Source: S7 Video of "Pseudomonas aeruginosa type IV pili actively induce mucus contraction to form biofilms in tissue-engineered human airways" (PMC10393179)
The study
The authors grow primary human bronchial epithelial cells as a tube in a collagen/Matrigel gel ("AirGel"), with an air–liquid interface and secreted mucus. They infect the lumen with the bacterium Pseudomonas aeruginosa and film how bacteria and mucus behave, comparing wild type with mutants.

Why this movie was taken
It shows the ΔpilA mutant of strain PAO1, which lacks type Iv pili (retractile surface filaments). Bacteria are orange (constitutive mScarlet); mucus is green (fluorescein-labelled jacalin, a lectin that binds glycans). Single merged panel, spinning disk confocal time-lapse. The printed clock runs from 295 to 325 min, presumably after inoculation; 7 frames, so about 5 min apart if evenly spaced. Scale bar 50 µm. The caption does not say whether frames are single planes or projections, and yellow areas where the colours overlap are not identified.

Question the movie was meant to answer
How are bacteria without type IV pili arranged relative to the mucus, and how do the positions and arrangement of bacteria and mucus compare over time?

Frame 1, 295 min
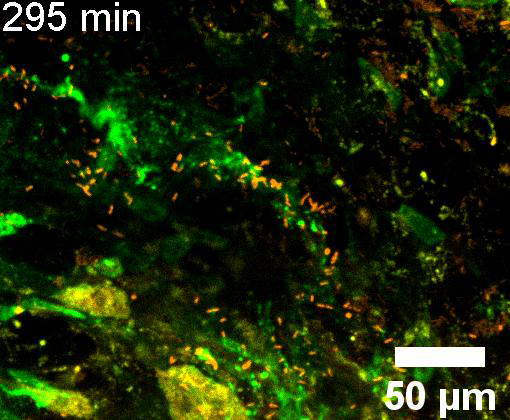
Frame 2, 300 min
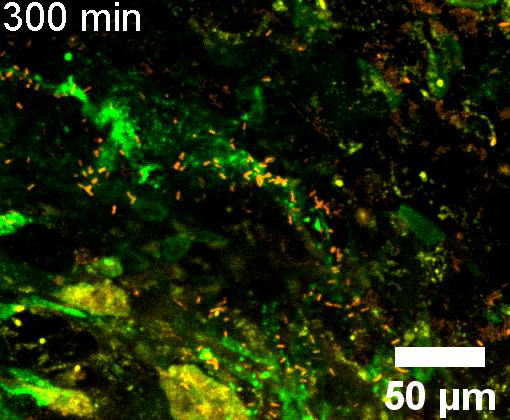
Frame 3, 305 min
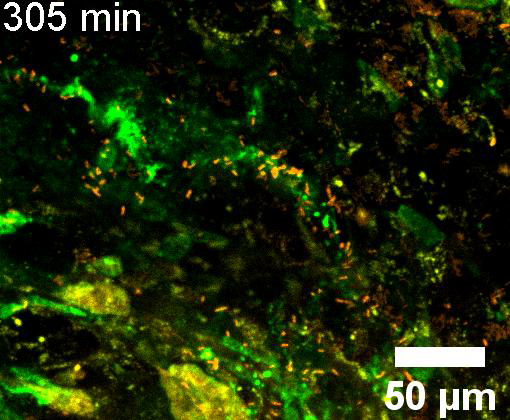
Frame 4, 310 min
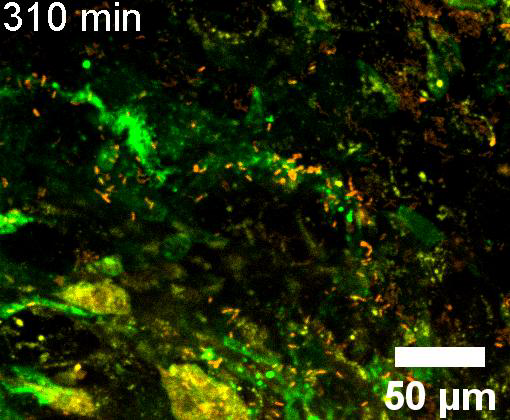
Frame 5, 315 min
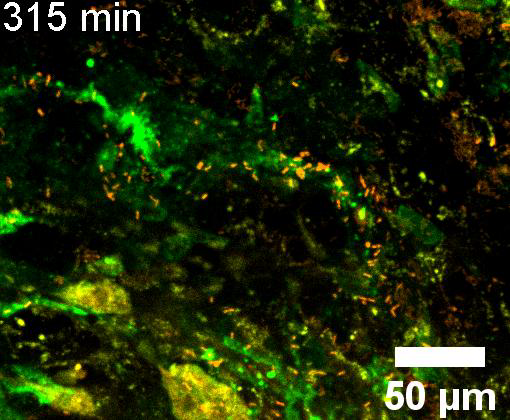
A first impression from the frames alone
Rods in apparently mucus-free space are carried as if embedded in a gel that jacalin does not show. The lone rod can be followed through all seven close-ups. It travels about 24 µm in steps of roughly 1.5, 5, 5.5, 2.5, 5 and 5 µm, close to the rhythm of the thick mucus (about 2, 4, 7, 2.5, 4 and 4 µm). It stays nearly upright, and the neighbouring Y-shaped pair keeps its shape. The ring-shaped outline it passes over stays fixed. A free micrometre-scale rod in watery fluid should reorient within minutes, so preserved orientation and shared timing suggest a jacalin-poor gel or a tether. The visible mucus may be only the densest or most jacalin-reactive part of a larger gel. If so, scoring bacteria as on or off mucus from jacalin would underestimate association.

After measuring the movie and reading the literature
Some bacteria in dark space follow nearby mucus
In one movie, two single bacteria in almost unstained space, and a pair in dimly stained space, travel about 25 micrometres in step with nearby stained airway mucus, while two other dark-space bacteria are lost after one frame; what holds the carried ones is not seen.

The movie cannot show what carries the rods. A second mucus label, beads, fast imaging and depth data are missing, and a search for faint moving green at the lone rod found none, with poor sensitivity.

The movement itself is real. Bacteria without type IV pili cannot pull themselves along, so a slow shared movement reports their surroundings. The reader's lone rod travels 25.0 µm over seven frames, step by step with the nearest green mucus (correlation 0.95 and 0.99 along the two axes). The ring it crosses is static when rods are masked, and neighbouring cells barely move. The pair and a third rod travel similarly, and spacing changes by only 1-3 µm. Free rods would separate far more (established knowledge).

How general is it? Four rods begin in dark surroundings in the examined area: two are carried, two disappear after frame 1. The pair lies in dim, not dark, mucus. By detection, 7 of 14 dark, 12 of 19 dim and 17 of 28 bright follow the flow, against a reversed-flow null of 1-12%; the 7 dark ones come from two rods. A cruder whole-field count gave 4 of 15 in the darkest bin. So some, not all, rods in dark space are carried.

The reader's argument from orientation is weaker: the third rod turns by tens of degrees while keeping step, and the pair's outline changes late.

Why they are carried is inference. Faint green moves with the mucus between the claw and the pair (7.2 levels against at most 0.34), which favours a dim fringe there. But the gap between pair and lone rod shows none, and a moving layer of 6 levels could have been missed. The display is clipped at black. A dim fringe is my preferred account, about 60%; a tether, a surface film or a jacalin-negative gel remain.

No other movie tests this (0 of 5). In S3, bacteria off mucus are re-found little above chance (17% against 10%), but that is an indirect check on another strain.

The source caption already says the bacteria move with flowing labelled mucus; S10 Fig shows some rods in dark areas without comment in its caption. The nearest paper I opened located barely visible mucus threads from beads moving together, and another shows one stain marks only part of mucus. What is left as new is one instance with two bacteria. Whether jacalin scoring undercounts attached bacteria was not measured.

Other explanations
1. Thin tether to the strand, no surrounding gel: about 20%. For: third rod turns while keeping step; no moving green in the lone-pair gap. Against: spacing changes only 1-3 µm. Not separable here.
2. Surface film at an air-liquid interface: about 10%. For: the model has an air interface. Untestable without depth.
3. Jacalin-negative gel of different composition: about 7%. For: no moving green at the lone rod. Against: sensitivity too poor, display clipped; nothing specific supports it.
4. Free rods in flowing liquid: about 2% for the carried rods. Against: a micrometre rod in water (a few tenths µm²/s, established knowledge) would separate by tens of µm; nominal relative diffusivity is 2.5e-4 µm²/s for lone-pair and 1.3e-3 for lone-third rod. For the two lost rods, swimming, detachment or leaving focus all remain open.
5. Drift or identity swap: about 1%. Background and ring are fixed; few similar rods are near.

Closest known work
PMC8620232 (opened, passages), nearest: pig airway; normal mucus is transparent, and barely visible threads were located from coordinated movement of beads in rows. Same: particle motion reveals mucus hard to see. Differs: beads, pig explant, a second stain confirmed the threads.
PMC5596833 (opened, passages): LTL or Alcian blue and 40 nm beads mark different material, so one stain shows only part of mucus. Differs: pig, no jacalin, no bacteria.
PMC13345036 (opened, passages): small particles can clear independently of strands. Differs: beads, pig.
PMC10393179 (source): ΔpilA bacteria move with jacalin-labelled mucus.
PMC9060506, PMC7541087: seen in search only.
Left as new: only the instance, two pilus-less rods beside jacalin-labelled mucus in an engineered airway.

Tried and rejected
- Residual-green correlation in moving vs fixed frame: dominated by fixed outlines.
- Moving-layer separation at the lone rod: no signal, low sensitivity.
- All-rod tracking by local green with one flow vector: only 4 of 15 darkest detections co-moving, 4 static, 1 lost, 6 other; 24-51 consistent tracks per step over the whole frame are neither static nor co-moving, partly because flow direction varies along the strand.
- First automated ring track was contaminated by moving material; redone with rods masked, ring static.
- Persistence proxy in other movies: not evidence of co-transport.
- My earlier count of three objects in dark space: corrected, the pair is in dim green.

